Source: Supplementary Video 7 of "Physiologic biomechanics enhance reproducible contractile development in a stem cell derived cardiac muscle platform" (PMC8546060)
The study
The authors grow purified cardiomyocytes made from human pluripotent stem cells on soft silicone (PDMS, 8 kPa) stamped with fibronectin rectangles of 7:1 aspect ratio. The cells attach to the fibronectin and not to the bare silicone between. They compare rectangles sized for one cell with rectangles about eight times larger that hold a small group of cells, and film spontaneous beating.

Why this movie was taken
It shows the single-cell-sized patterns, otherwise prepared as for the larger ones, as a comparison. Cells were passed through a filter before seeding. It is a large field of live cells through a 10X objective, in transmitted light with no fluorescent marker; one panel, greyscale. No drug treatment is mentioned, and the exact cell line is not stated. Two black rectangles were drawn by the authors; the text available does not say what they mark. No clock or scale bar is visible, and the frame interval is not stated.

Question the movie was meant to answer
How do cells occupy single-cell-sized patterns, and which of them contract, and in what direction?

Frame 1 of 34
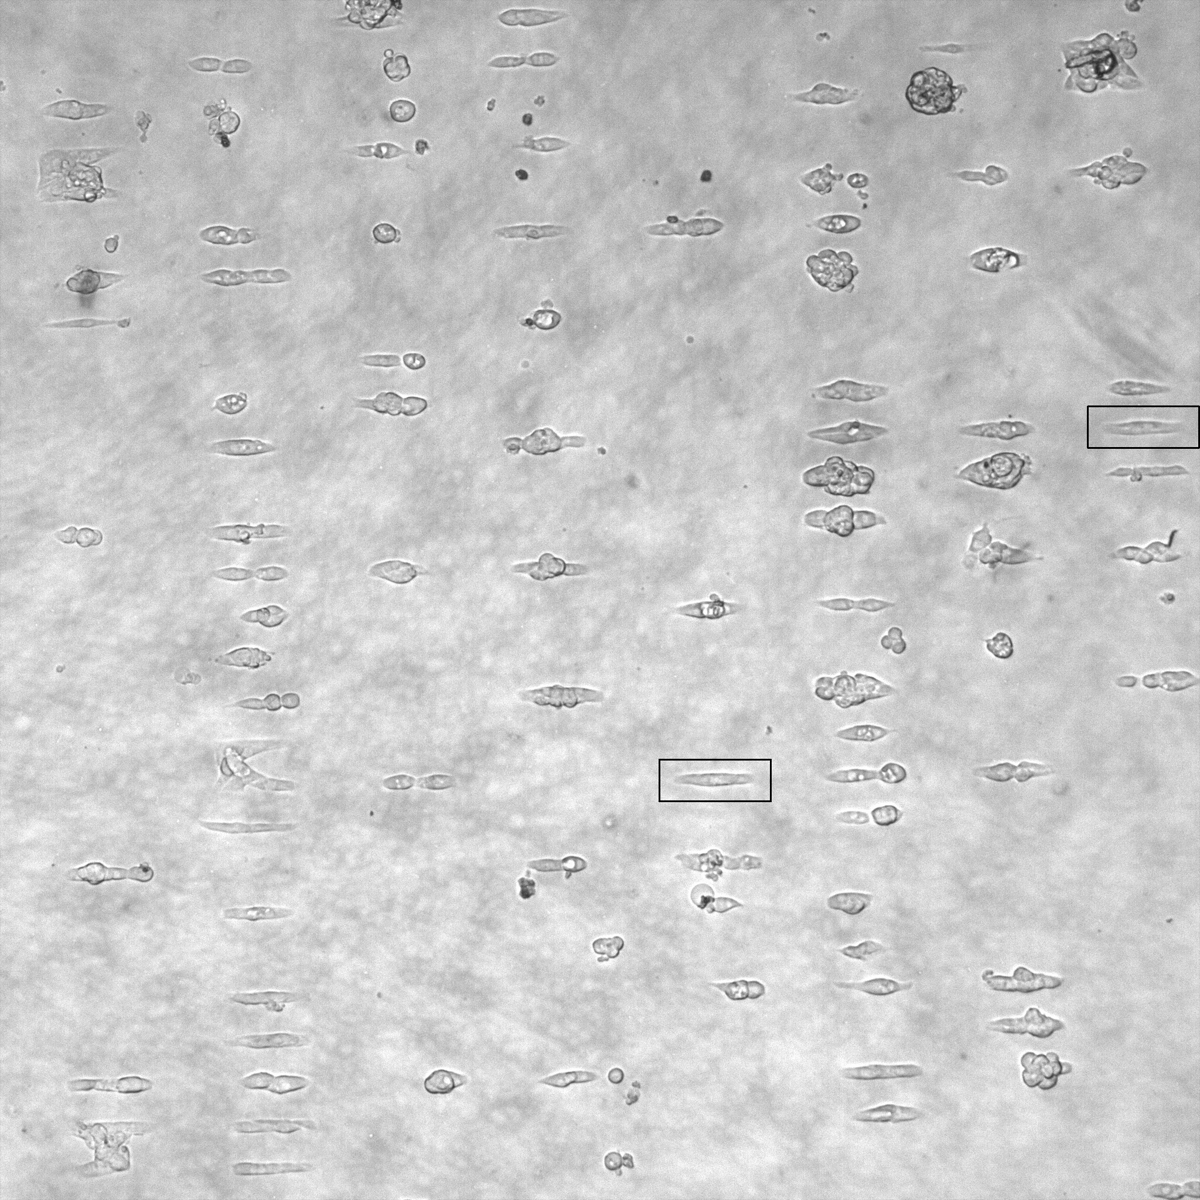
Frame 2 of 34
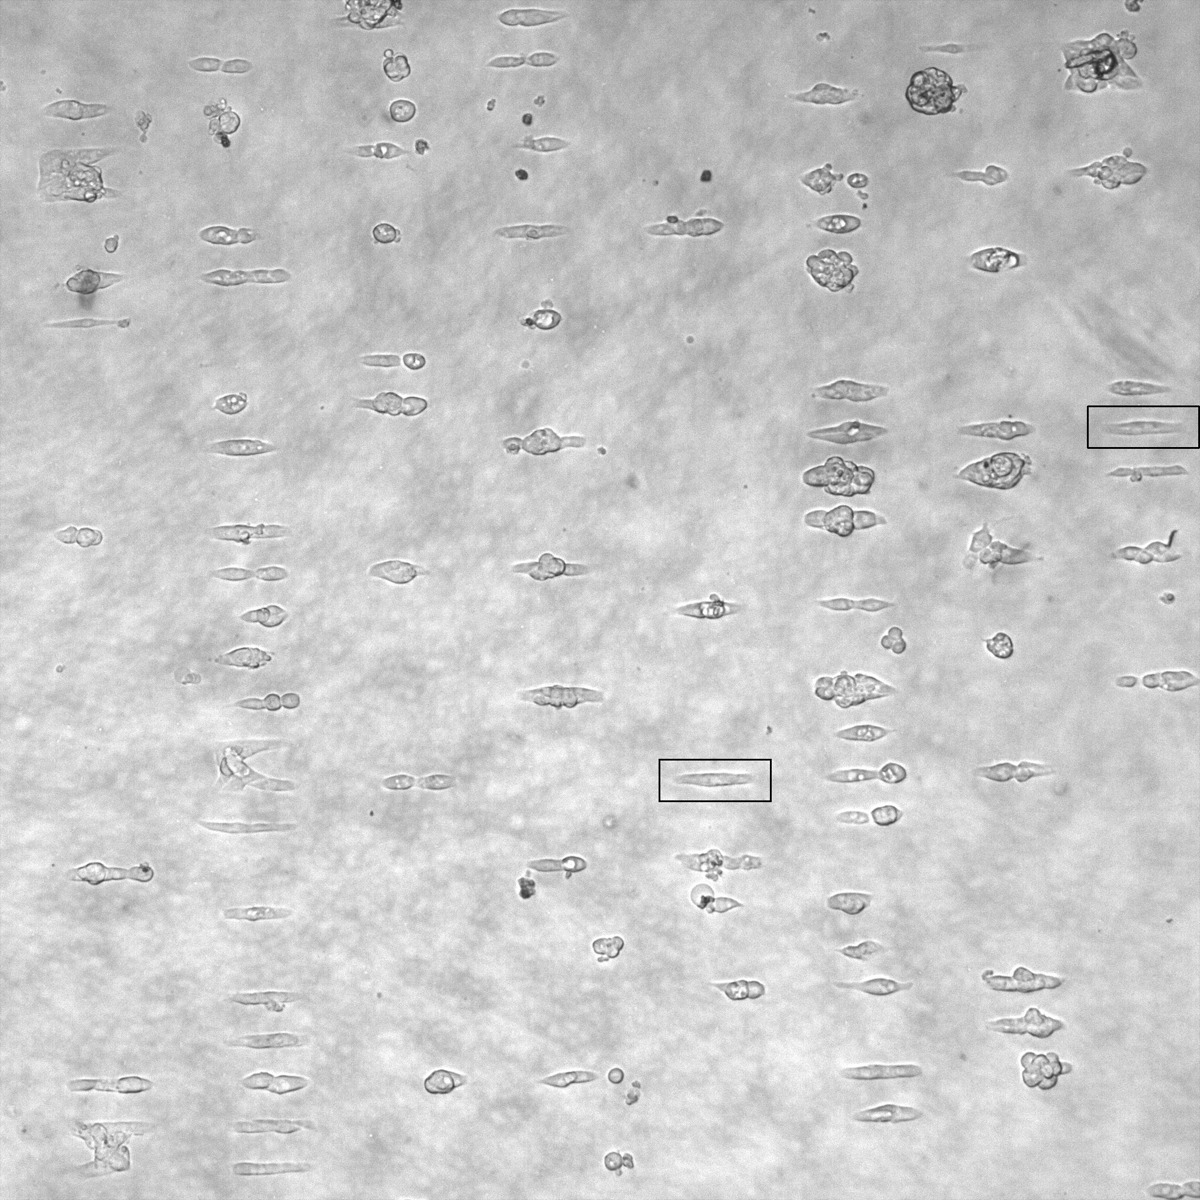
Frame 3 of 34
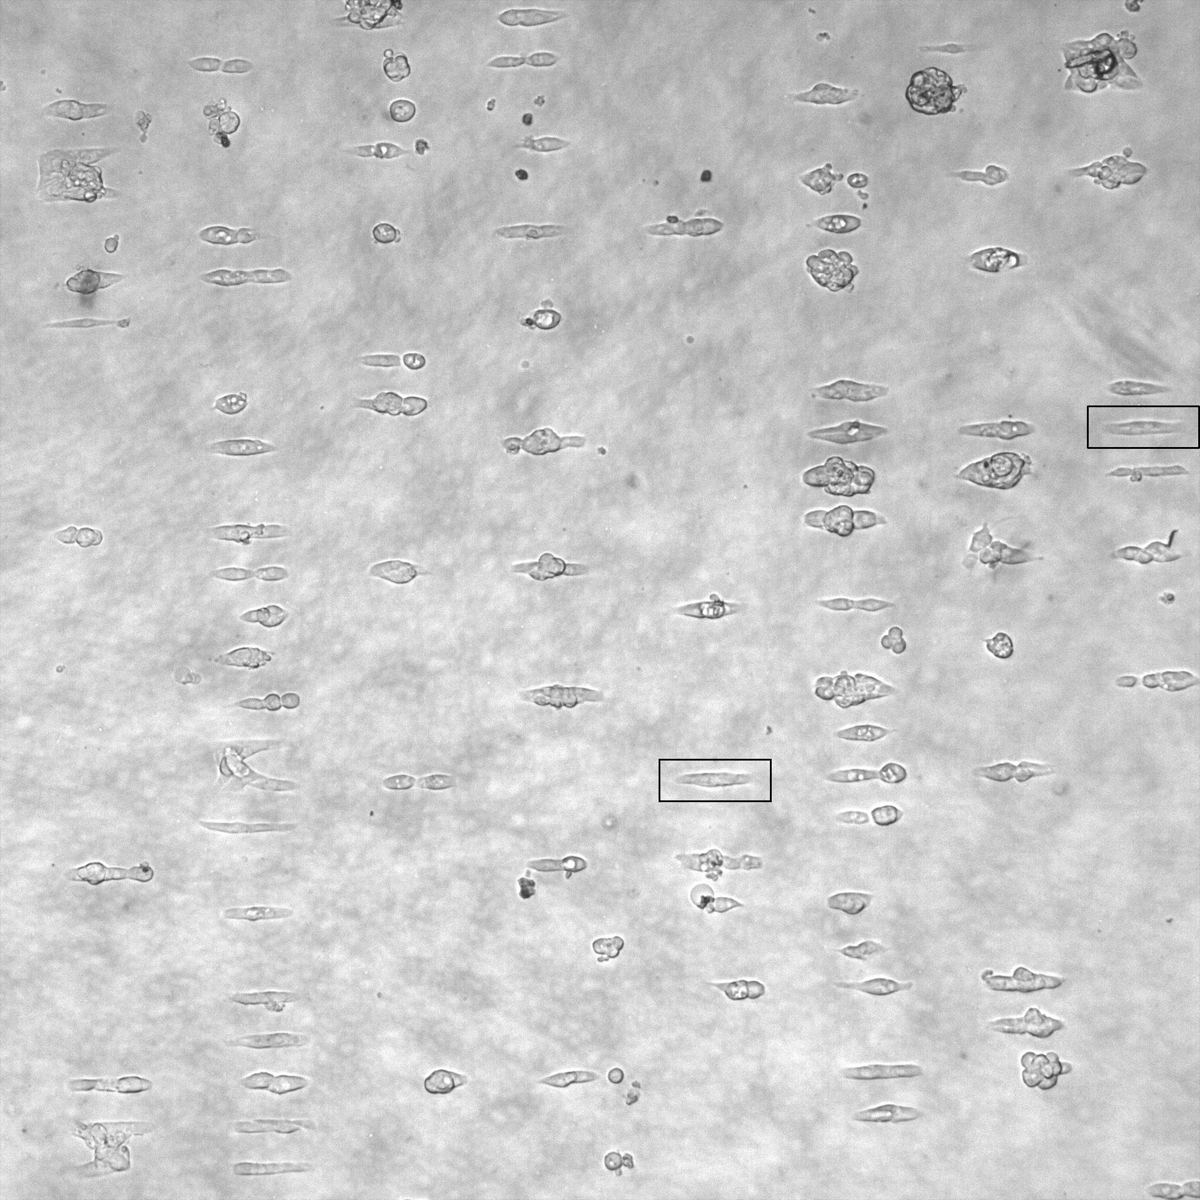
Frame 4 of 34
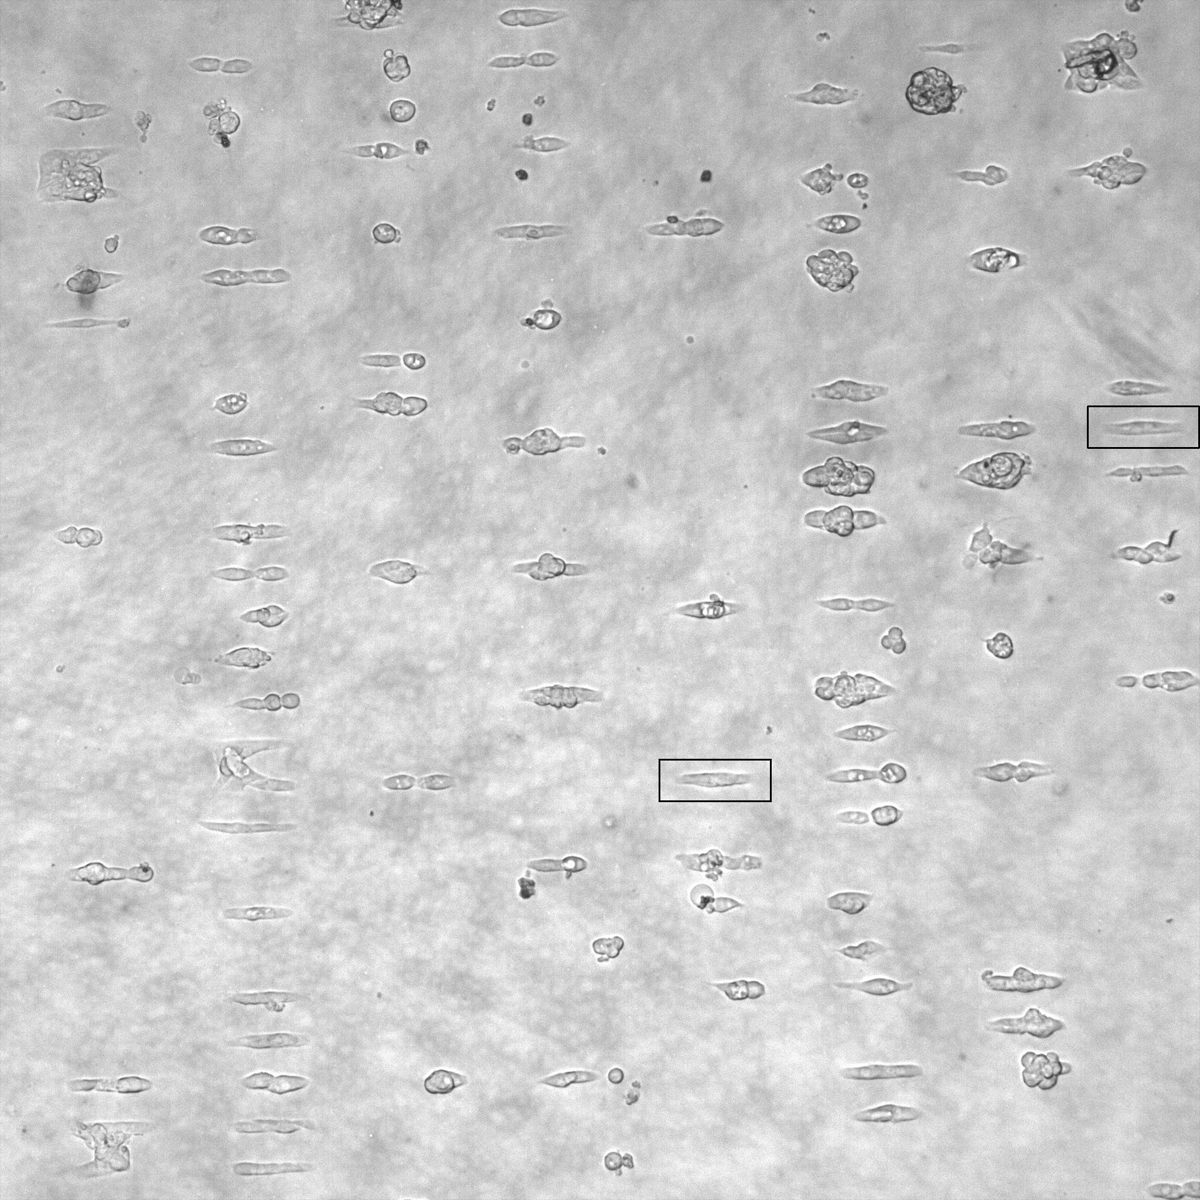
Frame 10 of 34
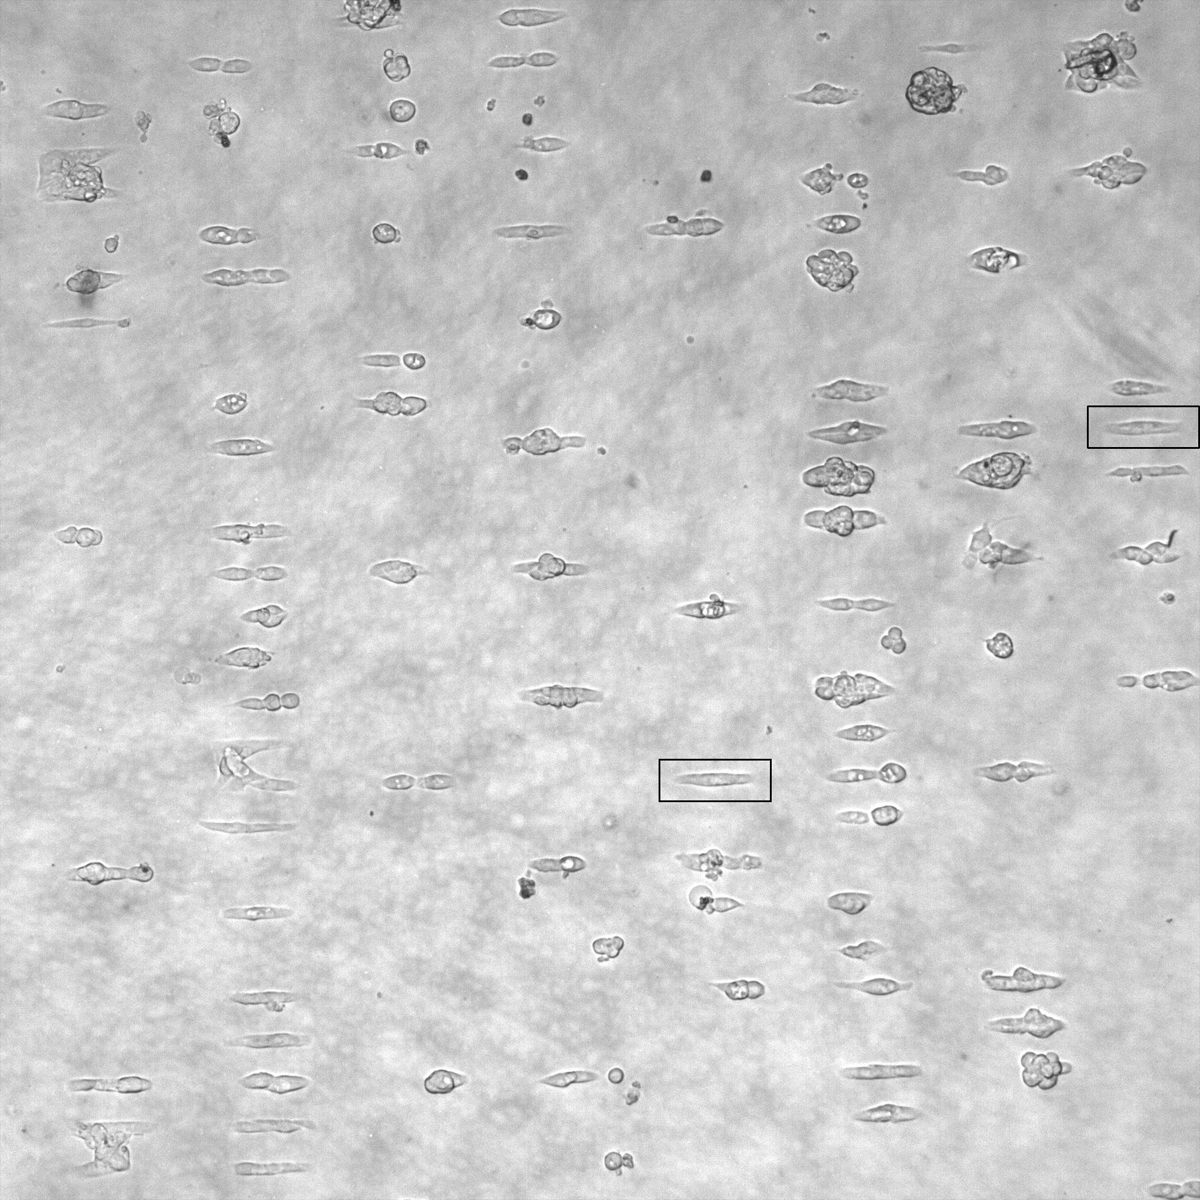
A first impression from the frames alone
Bridging groups hold a tensed free edge over bare silicone and twitch on top of it. Seen: the group's free edge stays smooth and inward-curved even when relaxed, spans silicone without fibronectin, and is pulled further in at each beat (relaxing at frames 2-3, again by frame 15, contracted at frame 34). Established: a concave edge pinned at adhesive points is the usual form of a contractile sheet or cable under tension. Inference: two contractile systems share the same anchors, a steady non-sarcomeric or non-muscle one and a phasic cardiac one. The group acts as a tiny suspended muscle loaded across the printed axis. This failure mode could be informative, because it would give a test of how transverse load affects cardiomyocytes beside lengthwise controls in one dish.

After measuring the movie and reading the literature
Island-bridging heart cell groups also shorten sideways
All three clumps of heart muscle cells that straddle the gap between two printed strips shorten slightly across the strips at each beat, which none of eleven clumps on one strip did, but only two of six inward-curved free edges are consistently pulled further in and the largest notch moves outward.

Three clumps of cardiomyocytes in this field straddle two neighbouring fibronectin islands and the nominally bare silicone between them. The first reader proposed that their free edges stay under steady tension and are pulled further in at each beat by a second, cardiac system.

The decisive tests for that mechanism (myosin inhibitors, staining, fibronectin image, side view) cannot be run on this movie. It stays untested. What can be tested is the motion.

The clumps beat, each with its own rhythm, while the frame drifts by at most 0.06 px. The stated timing is partly wrong: frame 15 is near peak contraction in two of three groups. The two left edges measured are concave at rest. At beats, only 2 of 6 concave free edges are consistently pulled in: the left edges of the middle and upper-left groups, by about 1.1 and 0.55 px at midspan. The most conspicuous one, the right notch of the middle group, moves the other way, out over the silicone by up to 1.65 px as its arms converge. Three are mixed or nearly still. A uniform inward pull is therefore not what the pixels show.

A different contrast is more regular. All 3 bridging groups shorten across the printed axis (-1.5, -0.8, -1.6 %; intervals below zero); 0 of 11 clumps confined to one island do, though six of those intervals include zero. Evidence against a strong reading: with looser windows the bridging values fall to -0.4 to -1.2 % and one of thirteen narrow island bodies is also slightly negative; outer borders converge by only about 0.25 to 0.6 px; in the middle group lengthwise shortening is larger. These are three groups in one dish, with one or two beats each, and I chose the windows.

The simplest account is that clumps landing on two islands contract along more than one axis, and each edge follows its neighbouring cells. Resting tension at concave edges is plausible from work on non-beating cells, but resting sarcomere tension, cortical tension or fibroblasts would look alike. Lateral bridging between close lanes by iPSC cardiac fibroblasts is already reported, and combined cardiac and non-muscle contraction is described for single cardiomyocytes (abstract only).

The source paper reports multi-cell occupancy and low yield; bridging was not mentioned in the text, Figs 1-2 and supplements searched. Supplementary Fig. 4 was not viewed. No complete bridge was found in three other movies.

Verdict: bridging and beating confirmed, uniform inward pull not, transverse shortening seen in 3 of 3, mechanism undecidable.

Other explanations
1. Two contractile systems on shared anchors (first reader). For: concavity persists at rest. Against: resting sarcomere or cortical tension, or a frozen spreading outline, looks the same; only 2 of 6 concave edges respond as stated. 0.25.
2. Fibroblasts or other non-myocytes form the edge. For: iPSC cardiac fibroblasts bridge laterally between close lanes, while myocyte-only cultures merged lanes little (PMC8496154). Against: the cells were lactate-purified (source Fig. 1). Untested without stain. 0.2; compatible with 1.
3. Misprinted fibronectin in the gap. Against: other gaps in the same column look empty. Not excluded. 0.15-0.2.
4. Passive dragging: island cells beat lengthwise, the bridge is inert. For: the middle group's body is carried about 1.2 px along the printed axis and its lengthwise strain is the larger. Against: in the other two groups transverse strain is, by point estimate, larger than or similar to lengthwise, though intervals overlap. 0.25.
5. Artefact of drift, focus or flicker. Against: drift <=0.06 px, separate rhythms, null strain <=0.1 %. Out-of-plane tilt of tall clumps could bias strain; tall single-island clumps do not show it. 0.05.

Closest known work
Nearest opened: PMC8496154 (passages). Same: cells on soft PDMS lanes bridge laterally between neighbours (iPSC cardiac fibroblasts), co-cultures merge lanes, strain by image correlation. Differs: myocyte-only cultures merged little; passages read do not measure free edges or transverse strain of a bridge. Left as new: the sign of transverse strain in three beating bridges and the mixed edge directions.
PMC8391736 (passages): concave arcs on patterned cells, R = line tension / surface tension, non-muscle myosin IIA and IIB. Differs: non-beating U2OS cells.
PMC4309897 (passages): keratinocyte sheets suspended over non-adhesive gaps, with actin cables. Differs: epithelium, hours, no beating.
PMC5807060 (abstract only): single cardiomyocyte adhesions sense fast cardiac plus slow non-muscle myosin contractions, so the two-system idea is already in print.
PMC6307863 (abstract only): arc-like muscle stress fibres precede sarcomeres. PMC6895104 (abstract only): strain mapping of beating cardiomyocytes.

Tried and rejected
Ridge tracing jumped between ridges on the middle left edge and a few upper-left frames and measured along rows, not normals, on the notch; edge-normal correlation was used for motion instead. By ridge fit the middle notch looked more, not less, curved at beats (2a 0.24 to about 0.28), because its arms converge; so 'flattening' is not claimed. Loose windows diluted the strain and are reported as weaker evidence. Regions of printed cells intended as quiet references gave only weak components. Video 2 tracking was too coarse and its arm is cropped. Frame interval unknown, so no rates or forces. Two searches for beating cardiac bridges over non-adhesive gaps found no direct match.

